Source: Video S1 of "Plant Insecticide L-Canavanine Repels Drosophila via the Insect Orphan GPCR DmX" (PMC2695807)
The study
The authors ask whether and how adult Drosophila melanogaster detect L-canavanine, a nonprotein amino acid found in the seeds of many legumes and described as a natural insecticide. They use feeding choice tests, drugs, mutants and tests of the proboscis (the extendable mouthpart).

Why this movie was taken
It illustrates the leg taste test in wild-type flies. The leg tarsi, which carry taste sensilla, are touched with a test solution and the proboscis is watched; an attractive sugar solution on the tarsi often makes a fly extend it. Flies were starved for about 20 h beforehand, and in the assay the proboscis was kept from touching the solution. Two greyscale panels, with no fluorescent marker: left, labelled "Sucrose", 100 mM sucrose; right, labelled "Sucrose Canavanine", 100 mM sucrose plus 40 mM L-canavanine. Label colours are text only. Each assay test lasted 5 s; the movie's frame interval, playback speed and scale are not given, and no clock is printed.

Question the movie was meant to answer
What does the proboscis do, and when, while the legs touch each solution, and does it differ between the two panels?

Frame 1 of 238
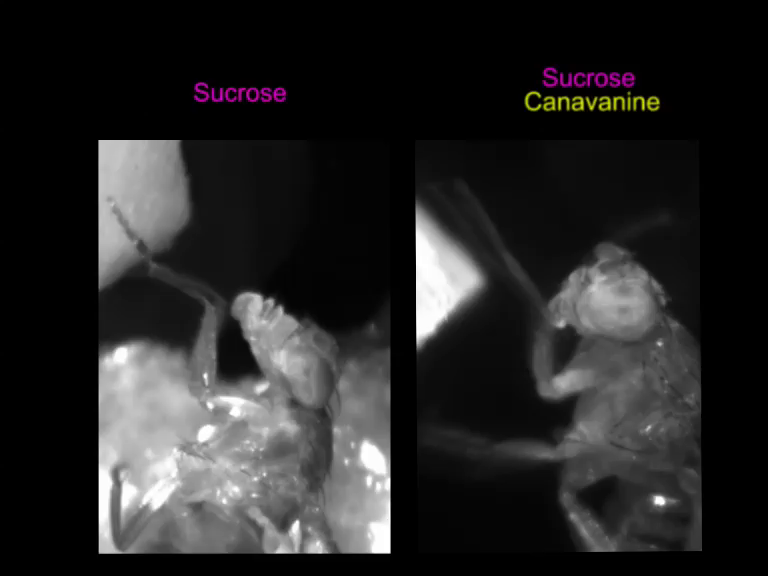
The fly's feeding decision starts in its feet: each tarsus carries taste bristles housing gustatory receptor neurons, some tuned to sugars and others to bitter or harmful compounds. From other work, sugar neurons send their signal through the ventral nerve cord to the brain's subesophageal taste centre, which can recruit motor neurons that unfold the proboscis in steps, from rostrum to haustellum to labellum. Bitter input can suppress that reflex, and about 20 h of starvation makes the fly readier to respond to sugar. The experiment probes whether canavanine, sensed through the legs alone, changes the response to the same sucrose.

In the sucrose fly, the foreleg is stretched out and its distal tarsus overlaps the pale object that presumably carries the solution, so sugar neurons may already be stimulated. Structures project from the front of its head, but a single view does not tell me whether these are antennae and face or a partly raised proboscis. In the sucrose plus canavanine fly, the mouthparts appear folded close against the head, in the resting posture. Its blurred foreleg passes near the presumed stimulus without clear contact, so this posture cannot yet be read as rejection; the fly may simply not have tasted anything.

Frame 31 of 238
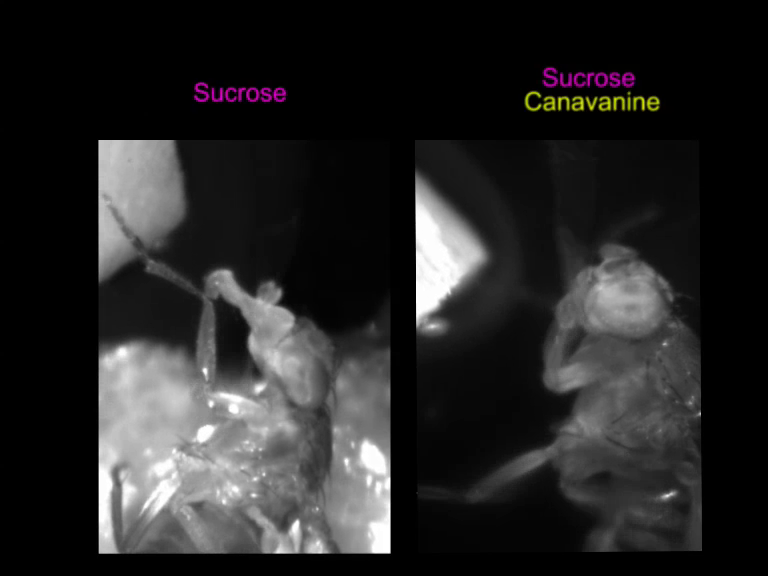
The sucrose fly has turned leg taste into a feeding movement. While its tarsus stays against the stimulus, the proboscis swings out between frames 11 and 16, with a broad rostrum, a slender haustellum and the labellum at the tip, and stays extended through frame 31. The labellum ends beside the fly's own foreleg, short of the stimulus, so the mouthparts need not have tasted the sugar. Sustained tarsal sugar-neuron input probably keeps the proboscis motor neurons active. The earlier, shorter projection was probably partly the proboscis, not yet extended.

The fly given sucrose plus canavanine does not extend. Its mouthparts show only as a short bulge beneath the face. Its forelegs and a more posterior leg keep moving, so it is not generally immobile. The visible foreleg swings away from the stimulus and is held up beside the head, with no clear tarsal contact. This could be avoidance or ordinary struggling, so bitter suppression of the sugar reflex remains possible but unproven here.

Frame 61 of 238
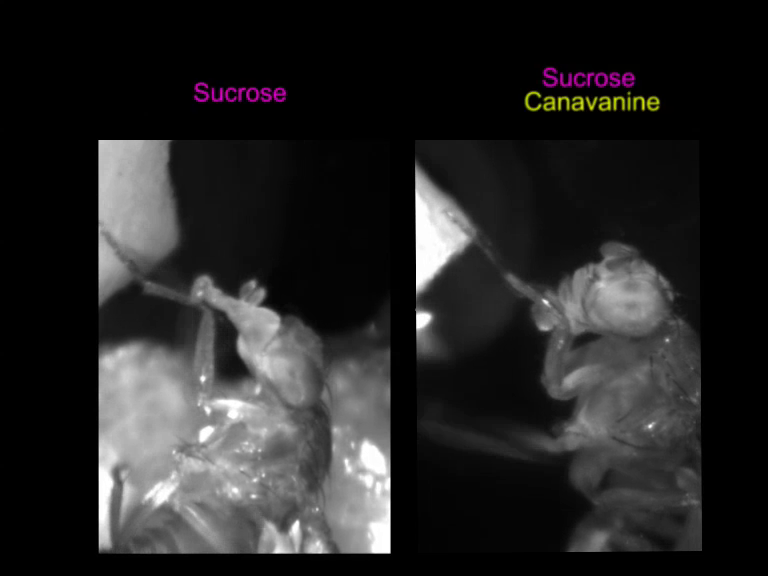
The canavanine fly now seems to answer leg taste too. Its foreleg swings back toward the stimulus from about frame 43, and by 53 to 55 the tarsus lies along it, the first convincing contact. Only a few frames later, by 57 to 58, its mouthparts reach further from the face, and through 61 a rounded tip, probably the labellum, shows beside the foreleg. Sugar neurons therefore can probably still recruit the proboscis motor neurons with canavanine present, so the earlier lack of extension probably reflected missing contact rather than bitter suppression. Any deterrent effect would have to appear in how far or how long the proboscis stays out; the overlapping leg makes its full reach uncertain.

The sucrose fly partly withdraws its proboscis by frame 41, giving back roughly two thirds of its earlier extension, holds it shortened through 51, then re-extends by 56 although its tarsus stays against the stimulus. Retraction therefore need not signal a deterrent. The motor drive fluctuates, perhaps through sensory adaptation or renewed sugar input as the leg shifts.

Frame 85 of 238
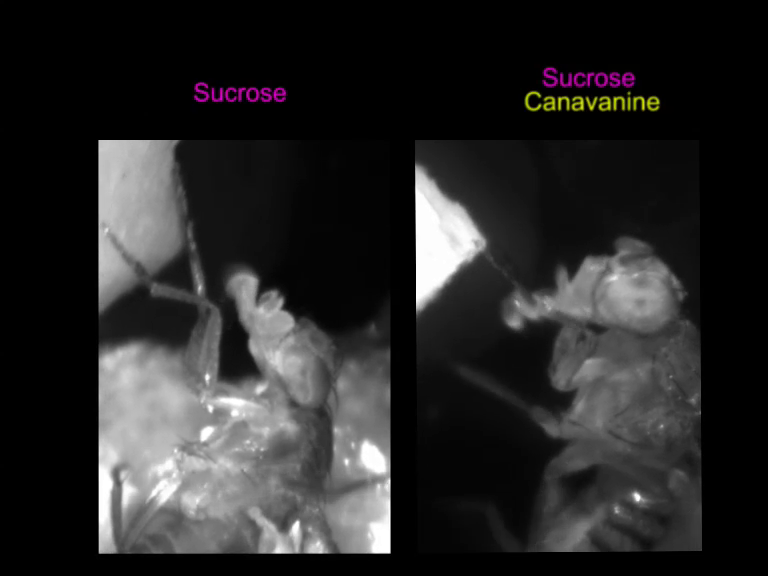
The canavanine fly now extends its proboscis clearly, so canavanine in the mixture has not prevented sugar-driven motor output. At first the labellum protrudes only a little beside the foreleg; by frame 77 it reaches further, and by 81 to 85 the rostrum has swung forward, carrying the haustellum and labellum well out from the face. This supports the tentative extension noted earlier. It builds in steps while tarsal contact shrinks to the tip at the stimulus edge. Sugar neurons probably still dominate, or bitter input is too weak or too slow to stop the reflex. A middle leg also swings forward near the stimulus at frame 77, but contact is not clear.

The sucrose fly stays extended to about frame 75, then partly withdraws a second time. By 79 to 85 the haustellum is drawn back and the labellum stands close to the antennae, the same half-folded pose as at 41 to 51. It does so although a second foreleg has reached the stimulus since about 70 to 73, so extra sugar contact does not prevent these pauses. Such interruptions now look like a normal part of feeding drive on sugar alone, so any canavanine effect must show in how completely and how long the proboscis withdraws.

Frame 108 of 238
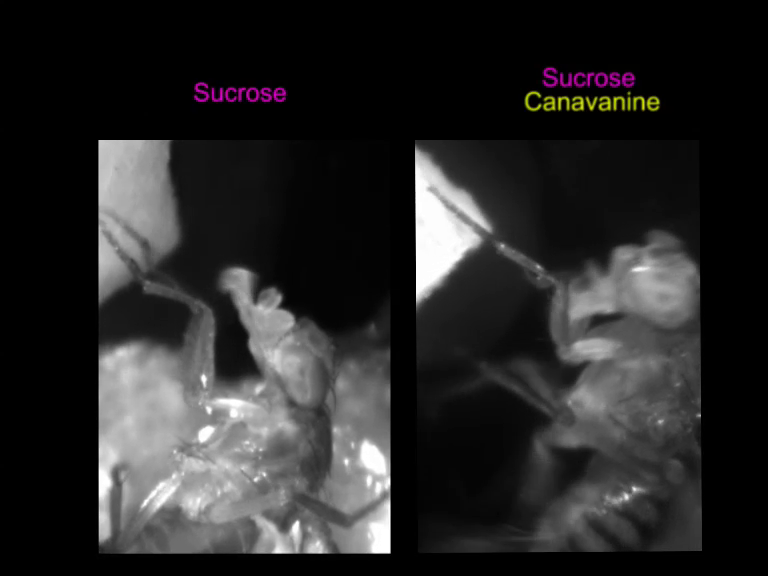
The canavanine fly completes its extension, then appears to pull back as its leg contact increases. By frames 93 to 97 the rostrum, haustellum and labellum are fully unfolded, with only a thin, probably far-side, foreleg reaching the stimulus edge. By frame 100 the near foreleg swings up and lays its tarsus well onto the stimulus. The labellum still shows beyond the leg then, is only a faint bulge at 104, and is gone by 108 as the head draws back. More sugar contact alone should favor extension, so bitter input from newly engaged tarsal bristles may be overriding the sugar drive. However, the leg hides the mouthparts, so this is suggestive only.

The sucrose fly re-extends by frames 87 to 89 and stays out to about 105, its labellum overlapping its own foreleg at 93. Its second foreleg leaves the stimulus by 97 without ending the extension, so input through one leg seems sufficient. By 107 to 108 the proboscis is being drawn upright and back again, just as the second foreleg returns to the stimulus. A start of withdrawal is therefore not specific to the mixture; what follows it is what could separate the flies.

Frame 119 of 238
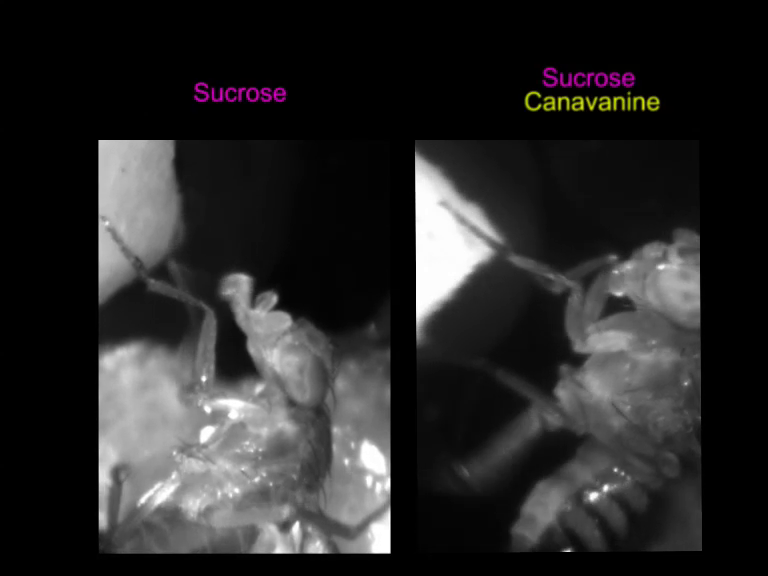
The canavanine fly now withdraws its proboscis while its near tarsus stays on the stimulus, so lost leg contact cannot easily explain the retraction. The broad rostrum still reaches the foreleg at frame 108, so withdrawal was incomplete then and the labellum was probably partly hidden. By 112 to 113 the mouthparts are drawn into a compact, rounded form beneath the face. The head then pulls back, and at 119 little projects, although the other bent foreleg covers part of the face. This fits bitter input building up and overriding sugar drive to the proboscis motor neurons. Sugar-neuron adaptation or a spontaneous pause could look the same. The hind leg also kicks repeatedly, which may be aversion or general struggling.

The sucrose fly makes its third partial withdrawal over the same frames: from 109 to 119 the haustellum is pulled back and the labellum stands close to the antennae. It still projects clearly, giving back only about half to two thirds of its extension. Its first tarsus stays on the sugar while the second foreleg leaves by about 112 and returns to the stimulus edge by 119. Both proboscises are thus drawn back at once, and the difference so far is depth: half-folded on sucrose, nearly fully folded on the mixture.

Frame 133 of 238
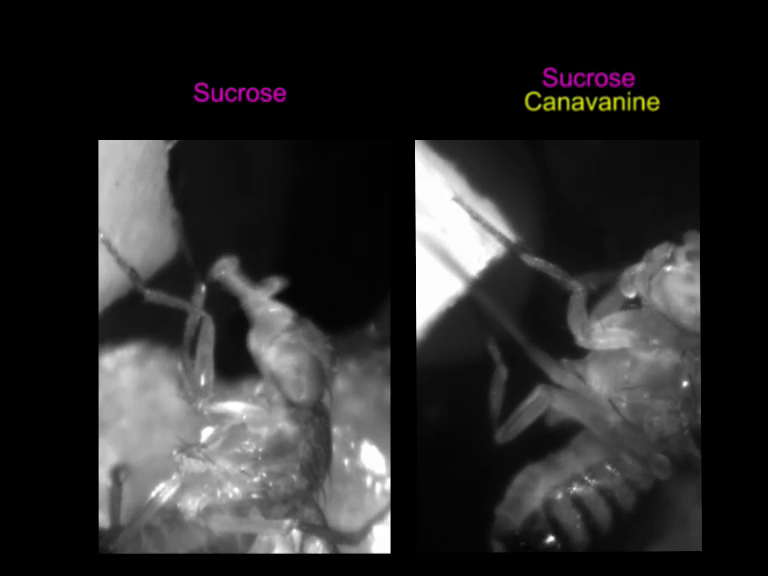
The canavanine fly holds its proboscis in while its near tarsus lies steadily on the stimulus, so the withdrawal is now a sustained state. The mouthparts stay as a small rounded tip under the face from frame 119 to 133, and remain folded as the other foreleg drops away from the head. This retraction is more complete and already longer than any of the sucrose fly's partial ones, which each lasted about 8 to 12 frames, making a brief pause less likely. Bitter neurons in the tarsus are probably still restraining the extension circuit, although sugar-neuron adaptation in this one animal is not excluded. By about 127 the hind leg has swung up and its thin tarsus reaches the stimulus edge, and from 131 a middle leg swings forward across the stimulus, too blurred to confirm contact. No extension follows by 133. The fly still moves its legs freely, so the proboscis is not still because of general paralysis.

The sucrose fly instead recovers from its third partial withdrawal: the proboscis is still shortened at 121, lengthens by 123 to 125, and is fully out by 127 to 129, tilting so that the labellum comes beside its second foreleg at 131. One tarsus stays on the sugar, and the feeding drive returns within a dozen frames or so. Only now do the two responses separate clearly in persistence.

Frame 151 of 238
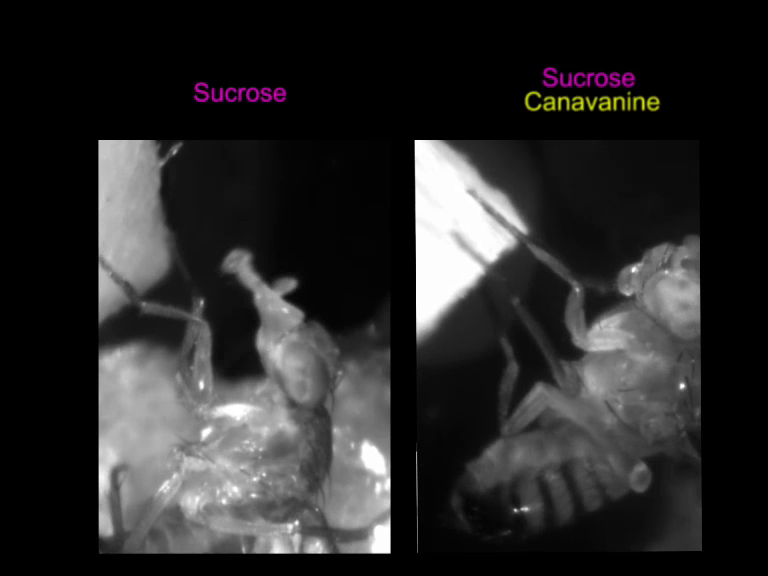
The sucrose fly keeps its feeding drive on while its proboscis reaches and draws back again, as if searching. Between frames 139 and 145 the head tilts the proboscis away from the stimulus, the haustellum bends back so that the reach shortens by about a seventh, and the labellum hooks over at its tip. By 148 to 151 it straightens and reaches toward the sugar again. This is a fourth shortening, now more upright and only about 6 frames long. One tarsus stays on the sugar throughout, so sugar input probably maintains the drive while other motor neurons redirect the proboscis, perhaps because the labellum finds no food.

The canavanine fly stays retracted, its mouthparts a small rounded tip beneath the face, although the near tarsus remains on the stimulus. The middle leg has settled with its end overlying the stimulus, making a second contact likely, though its depth is uncertain, and the hind tarsus still reaches the edge. Fresh sugar input there might be expected to revive extension if adaptation in the first leg were the whole cause; none follows, which modestly favors continuing bitter suppression. The abdomen swings outward, so the fly remains active.

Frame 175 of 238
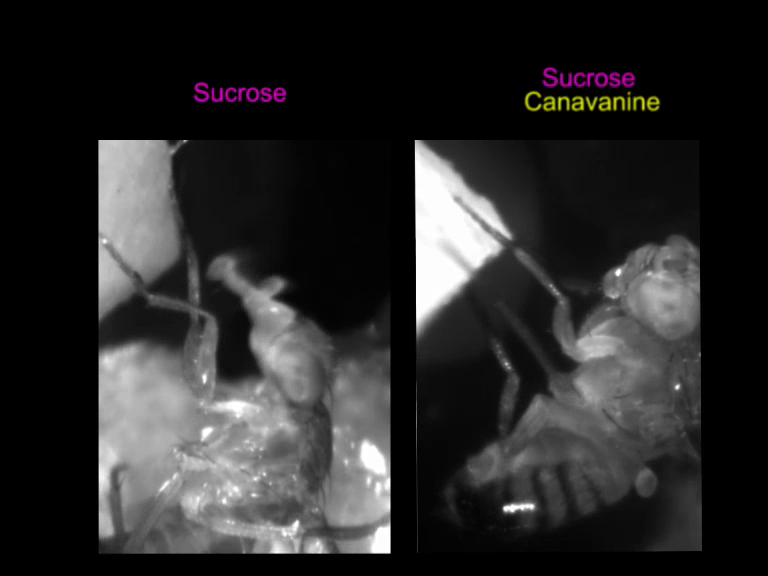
The canavanine fly keeps its proboscis folded while the solution stays on its leg, so the inhibited state is stable. Its near tarsus and the defocused middle-leg end remain over the stimulus, the mouthparts form only a small rounded tip below the face, and no extension is attempted. Its legs have also quieted: leg, body and stimulus shift together rather than the leg pulling away. Retraction therefore does not depend on active struggling, and the fly is not withdrawing its foot; what is suppressed is the feeding movement. Continuing bitter input could do this, though stillness also fits sugar-neuron adaptation.

The sucrose fly keeps extending and redirecting its mouthparts. The second foreleg is off the stimulus by frame 153 and back at its edge from about 161 to 163, and the proboscis stays out, leaning toward the stimulus, all that time. It then shortens for a fifth time, upright with a bent haustellum, at 164 to 170, although the second leg has returned, and sweeps back out by 173 to 175. These pauses therefore do not follow loss of leg contact. Prolonged sugar contact alone need not end extension lastingly, at least in this animal.

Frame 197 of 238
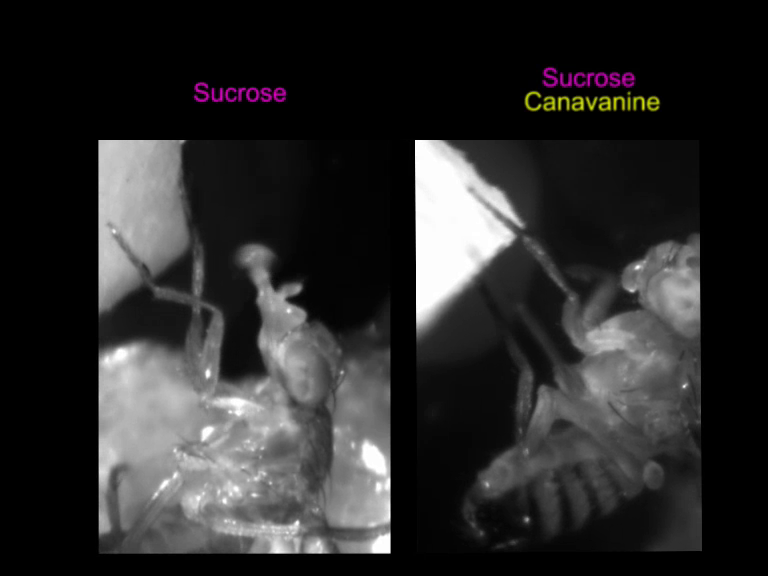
The sucrose fly's feeding drive persists, and its motor output alternates between reaching and drawing back. With one tarsus steadily on the sugar and the other foreleg along its edge, the proboscis leans toward the stimulus through frames 179 to 182. It then swings upright and shortens at 189 to 195 as the haustellum bends and the labellum hooks over, its sixth such pause. By 197 it straightens again, and the labellum looks broad and cap-like. The labellar lobes may be spreading, which in other work is the final step of extension (PMC5315463), but a rotated view could look the same. Extension keeps returning without ingestion, so leg taste probably keeps driving it.

The canavanine fly remains inhibited: its mouthparts stay a small rounded tip while the near tarsus lies on the stimulus. The middle-leg end now only just overlaps the stimulus edge, the hind tarsus reaches the same edge, and the other foreleg is folded near the face, so the near leg appears to be the main taste input. The sucrose fly also kept its proboscis out with one tarsus on the sugar, so reduced leg contact alone poorly explains the difference.

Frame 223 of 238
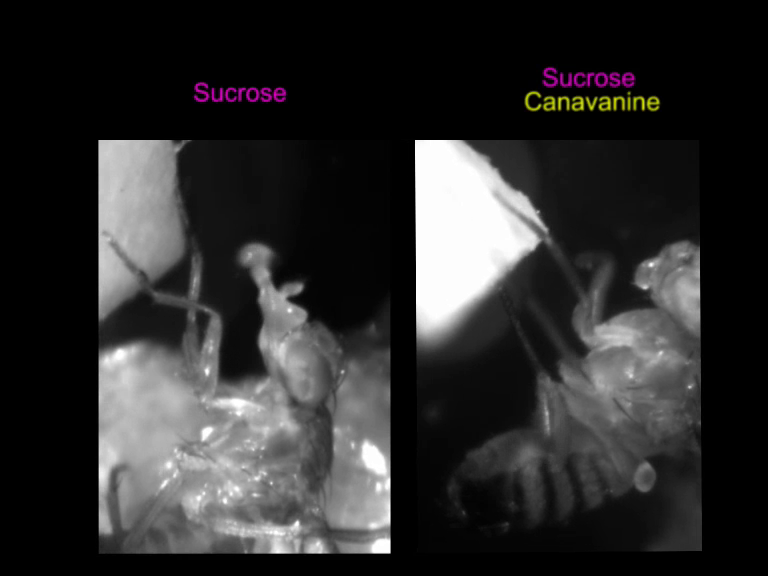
The sucrose fly's feeding drive persists, and its proboscis movements now form a clear repeating motor cycle. While one tarsus stays on the sugar and the other lies at its edge, the proboscis leans toward the stimulus from frame 201 to 210. It then swings upright, bends its haustellum and shortens at 213 to 221, and straightens again by 223, returning to nearly the pose of 197. This is the seventh shortening: they centre near frames 46, 82, 114, 143, 167, 192 and 217, so the interval has fallen from about 36 frames to about 25. Sustained leg taste probably permits this searching-like pattern while the labellum finds nothing to drink, and the quickening may reflect rising feeding drive. The labellum looks broad and cap-like again in the same pose, so the possible lobe spreading noted earlier may be only a changed viewing angle.

The canavanine fly makes no visible attempt to extend: its mouthparts remain a small rounded tip. Its near tarsus overlies the stimulus about as far as before, even as leg and stimulus shift together, so loss of contact does not explain the silence. Continuing bitter inhibition fits best, though sugar-neuron adaptation specific to this animal remains possible.

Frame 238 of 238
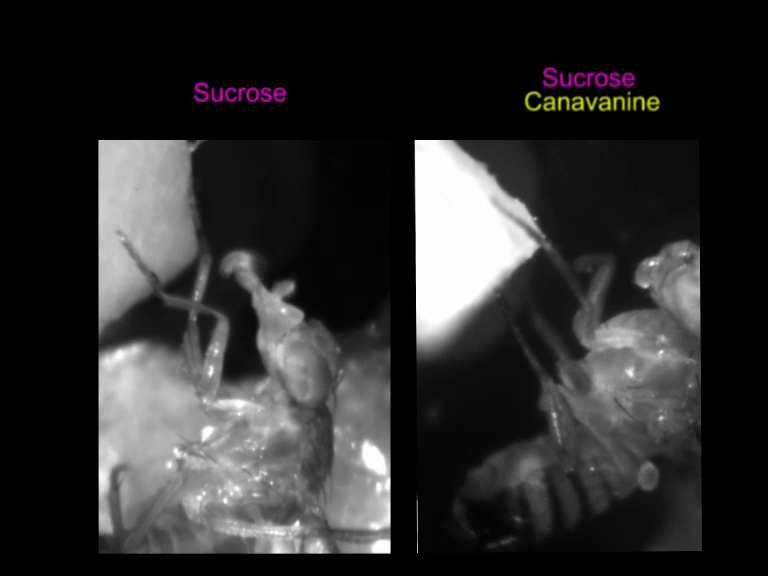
The sucrose fly makes one more reach as the movie ends, so its feeding drive has not run down. From frame 223 the head tilts the extended proboscis toward the stimulus, fastest around 228. By 231 the labellum is beside the second foreleg, short of the sugar, and it then eases back by 235 to 238 without shortening. The labellum looks narrow during the lean at 229 to 231 and broad again by 235 to 238, so its apparent width follows head pose, and a viewing effect explains it at least as well as lobe spreading. One tarsus remains on the sugar and probably sustains this drive.

The canavanine fly stays retracted, its near tarsus still over the stimulus and its mouthparts a small rounded tip. Overall, both flies extended and both drew back at times, but the sucrose fly only half-folded and re-extended within about a dozen frames, seven times, while this one folded fully by about frame 112 and never re-extended, soon after fuller tarsal contact. Bitter-neuron input overriding the sugar reflex is the likeliest explanation. With one animal per solution, the movie cannot exclude individual sugar adaptation, nor show which neurons or receptor detect canavanine.

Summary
Taste neurons in the leg tarsi report food to the brain. In other work, sugar input recruits the motor neurons that unfold the proboscis, in the order rostrum, haustellum, labellum (PMC5315463), and bitter input suppresses that reflex. No clock is printed, so times are frame numbers.

The sucrose fly, its tarsus on the stimulus, swings its proboscis out between frames 11 and 16. It then alternates between full reach and brief partial withdrawals, centred near 46, 82, 114, 143, 167, 192 and 217, each lasting about 6 to 12 frames and giving back roughly half to two thirds of the extension. It re-extends every time and is fully out at 238.

The canavanine fly starts folded, without clear leg contact. After its tarsus reaches the stimulus by 53 to 55, the mouthparts emerge by 57 to 58; the proboscis is clearly out by 85 and fully unfolded by 93 to 97. Fuller tarsal contact follows at 100. The proboscis folds against the face by about 112 and stays in to 238, although the near tarsus remains over the stimulus. Bitter input probably overrode a sugar response that had already begun.

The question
The movie answers this partly. Both flies extend the proboscis and both draw it back at times, but on sucrose the withdrawals are partial and brief, whereas on the mixture a single withdrawal is nearly complete and lasts from about 112 to the end. So the difference lies in how deep and lasting retraction is, not in whether the reflex starts. In the companion movie one fly on sucrose plus caffeine, a bitter compound, likewise extends and has folded by frame 160 with a foreleg still reaching the solution, which fits a bitter effect. Timing in seconds is unknown, and the foreleg partly hides the mouthparts around 100 to 108. With one fly per solution, individual variation or sugar adaptation remains possible, and no receptor or neuron is identified.

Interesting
1. The canavanine fly extends with only tarsal-tip contact, then retracts soon after more of the tarsus touches (85 to 112). Deterrent input may depend on which bristles are wetted, or simply build up slowly. My confidence is low to moderate. Touching single tarsal segments, with calcium imaging of bitter neurons, would separate these.

2. The canavanine fly stops extending yet leaves its near tarsus on the stimulus (133 to 238). Bitter taste may gate the feeding circuit without triggering leg withdrawal. The dissociation is clear here, but its cause is uncertain, since the fly may be restrained. Tracking legs and proboscis in many flies, including with canavanine alone, would test this.

3. The sucrose fly repeats a reach, partial withdrawal, reach cycle from about frame 41 to the end, with the interval shortening from about 36 to 25 frames, whether or not the second foreleg is on the sugar. Sustained leg sugar may drive a searching rhythm that ingestion would end. The cycle is clear in this fly; its purpose and quickening are guesses. Timed recordings with sugar removed, or with drinking allowed, would test this.

